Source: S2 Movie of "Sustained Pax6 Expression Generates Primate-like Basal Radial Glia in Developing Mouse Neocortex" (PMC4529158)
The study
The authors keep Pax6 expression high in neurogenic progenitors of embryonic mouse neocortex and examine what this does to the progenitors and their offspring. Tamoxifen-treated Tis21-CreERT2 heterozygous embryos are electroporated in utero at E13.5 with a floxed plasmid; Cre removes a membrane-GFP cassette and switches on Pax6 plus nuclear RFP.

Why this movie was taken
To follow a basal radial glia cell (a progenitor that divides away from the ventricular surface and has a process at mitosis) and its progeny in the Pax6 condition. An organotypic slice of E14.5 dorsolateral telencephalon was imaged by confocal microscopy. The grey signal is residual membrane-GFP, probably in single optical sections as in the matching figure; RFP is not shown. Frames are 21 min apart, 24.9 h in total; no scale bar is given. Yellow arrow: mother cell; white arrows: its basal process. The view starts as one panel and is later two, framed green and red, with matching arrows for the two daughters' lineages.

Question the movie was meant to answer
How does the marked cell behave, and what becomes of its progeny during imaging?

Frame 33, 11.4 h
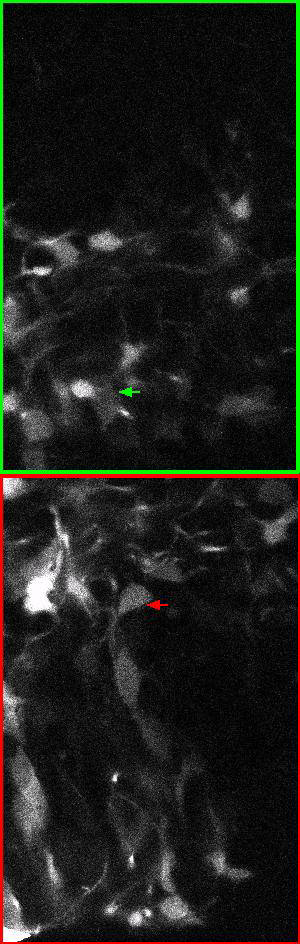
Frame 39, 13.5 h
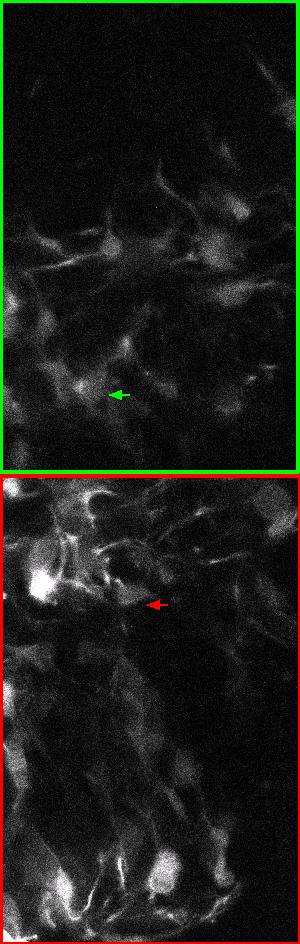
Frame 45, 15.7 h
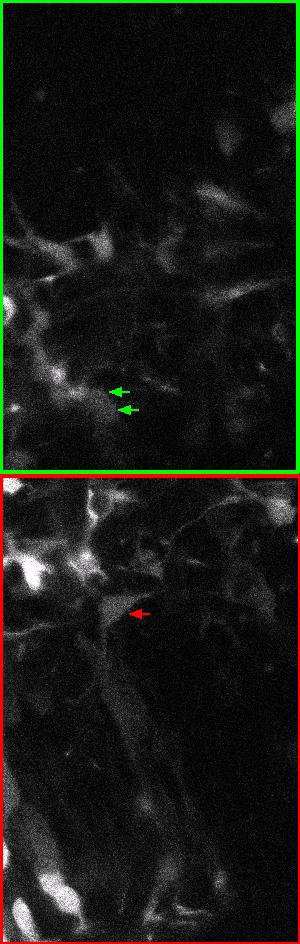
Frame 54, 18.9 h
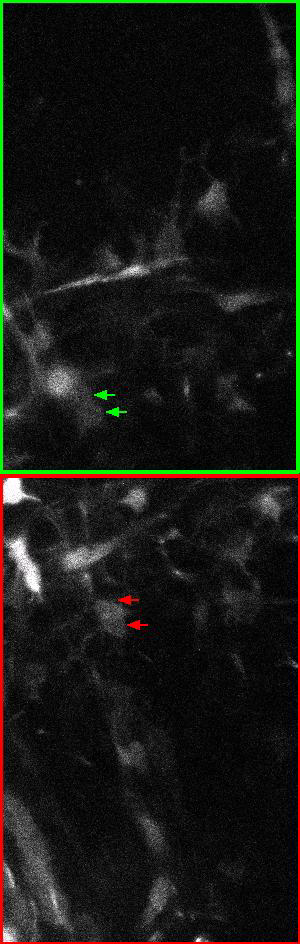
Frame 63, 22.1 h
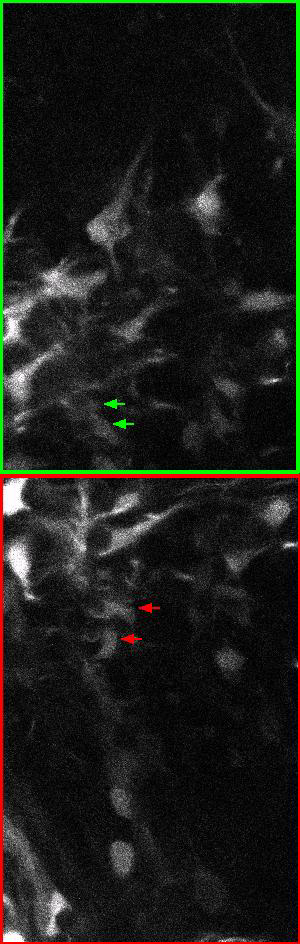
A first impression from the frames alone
Both sisters probably re-enter mitosis within about two hours of each other, after an unexpectedly short interval. Frames: the mother divides between frames 1 and 2. The red-arrow daughter rounds at 17.4 h and is two-lobed at 17.8 h, and the green-arrow daughter probably divides near 15.7 h. Established: mouse intermediate progenitors usually divide once into two neurons, and published average cycles at this stage (values cited in the notes) are longer than these 15-17 h intervals. Inference: the sisters may have inherited similar cell-cycle state, and sustained Pax6 may favour a fast amplifying cycle. Only the red division is resolved; the green one rests largely on arrows. A live slice with one lineage cannot give a population cycle length.

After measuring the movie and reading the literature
Both sister cells divide again; already plotted
After one basal radial glia cell divides, one daughter visibly divides again about 50 frames later and her sister probably does so six frames earlier; the authors already plot both divisions, and the timing resembles that of two control cells.

What cannot be tested comes first. Whether sisters inherit a cell-cycle state, or Pax6 speeds the cycle, needs many sister pairs and control bIPs. Here there is one pair, no control bIP, and one of the two later divisions is unresolved.

A basal progenitor whose two daughters both divide again has amplified the pool instead of making two neurons. The red daughter is polygonal until frame 49, round at 50 (circularity 0.60 to 0.89) and in two parts at 51; two bodies are apart by frame 63. Against this, neighbours and brightness change between 49 and 50, so the optical section may have shifted, and circularity again reaches 0.81 at frame 56. The split and later separation still make division very likely.

The green daughter lies against a brighter cell. A dim blob looks roundish at 44 and elongated at 45, where a second arrow appears, but no furrow is resolved and all segmentation merges it. Fig 7 has the same overlap. The authors had z-stacks, so I hold the division probable, not shown.

The paper reports all of this. The text describes both daughters dividing again, Fig 7 shows it, and S10 Fig plots 15.1 and 17.2 h. Both daughters re-enter in 1 of 6 Pax6 and 0 of 7 control bRG divisions, and in S1 Movie the arrows mark one daughter only.

The interpretation is not supported. Two control bRG daughters divide at 16.0 and 18.0 h, and mean cycle is 17.0 h in control (n=2) and 18.4 h with Pax6 (n=4). Fairly, 15.1 h is the shortest of the six, and the controls are bRG, not bIPs. A 2.1 h gap is not special: 8 of 14 non-sister pairs are as close, although all are cells selected for dividing in the window. Sister synchrony is known in cultured spinal cord progenitors and correlated sister cycles in intestinal organoids.

The clock is inconsistent. The legend says 21 min per frame, and S10 fits it. Fig 7's labels, 17:12-17:36 and 19:36-20:00, fit the same frames at 24 min, and Methods says 22 or 24 min. At 24 min the intervals become 17.2 and 19.6 h. The pixels cannot decide, but "unexpectedly short" rests partly on that choice.

Verdict: seen for red, probable for green, already reported, and timing not shown to be unusual.

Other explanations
1. Sisters inherit cell-cycle state: untested, 1 pair. Of 14 non-sister pairs among the six S10 intervals, 8 differ by 2.1 h or less, so the gap is not special; all six are re-entering cells selected by the imaging window and most pairs mix conditions. Correlated sisters exist in other tissues. About 0.3 that it is true in these cells, on outside evidence only.
2. Pax6 gives a fast cycle: against, control 16.0 and 18.0 h and a longer Pax6 mean, and Pax6 is reported to lengthen G1. For: aRG trend from 21.0 to 18.5 h, no significant difference. About 0.1.
3. Green pair misassigned, bright neighbour or adjacent cell taken for a daughter: for, overlap in every frame examined from 44 to about 60 and Fig 7's left green arrow beside the bright cell. About 0.25.
4. Ascertainment by a finite tracking window favours short, close intervals: inferred, not tested. About 0.6 that it contributes.

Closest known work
Nearest: PMC4529158 (source, opened): the same two cells, divisions and intervals. Left as new: only the note that its frame clocks disagree, which is a timing correction and not biology.
PMC6078350 (opened): most sibling mouse spinal cord progenitors in culture divide within a few hours of each other; other tissue, many lineages.
PMC9708068 (opened): intestinal organoid sisters have correlated cycle durations, R = 0.80; other tissue.
PMC2398773 (opened): about 10% of rodent basal progenitors thought to make more basal progenitors; no sister intervals in the passages read.
PMC6249377 (opened): Pax6 lengthens G1 in cortical progenitors; loss of function.
PMC11098750 (opened): human bRG symmetric divisions in the abstract; no match for synchrony or cycle length words.
Calegari 2005 and Arai 2011 seen only as citations in a check.

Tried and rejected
Shape measures on the green cell: always merged with the bright neighbour, so uninformative. Red values in merged frames (36, 39-41, 51) not used as shape evidence. Eccentricity dropped as evidence because it is no lower at 50 than at 46 or 56. Fig 7 could not be pixel-matched to the movie (no figure files on disk); matched by eye and by arithmetic of time labels. Searches for a paper on sister synchrony in mouse basal progenitors found none among nine searches, a limited search.

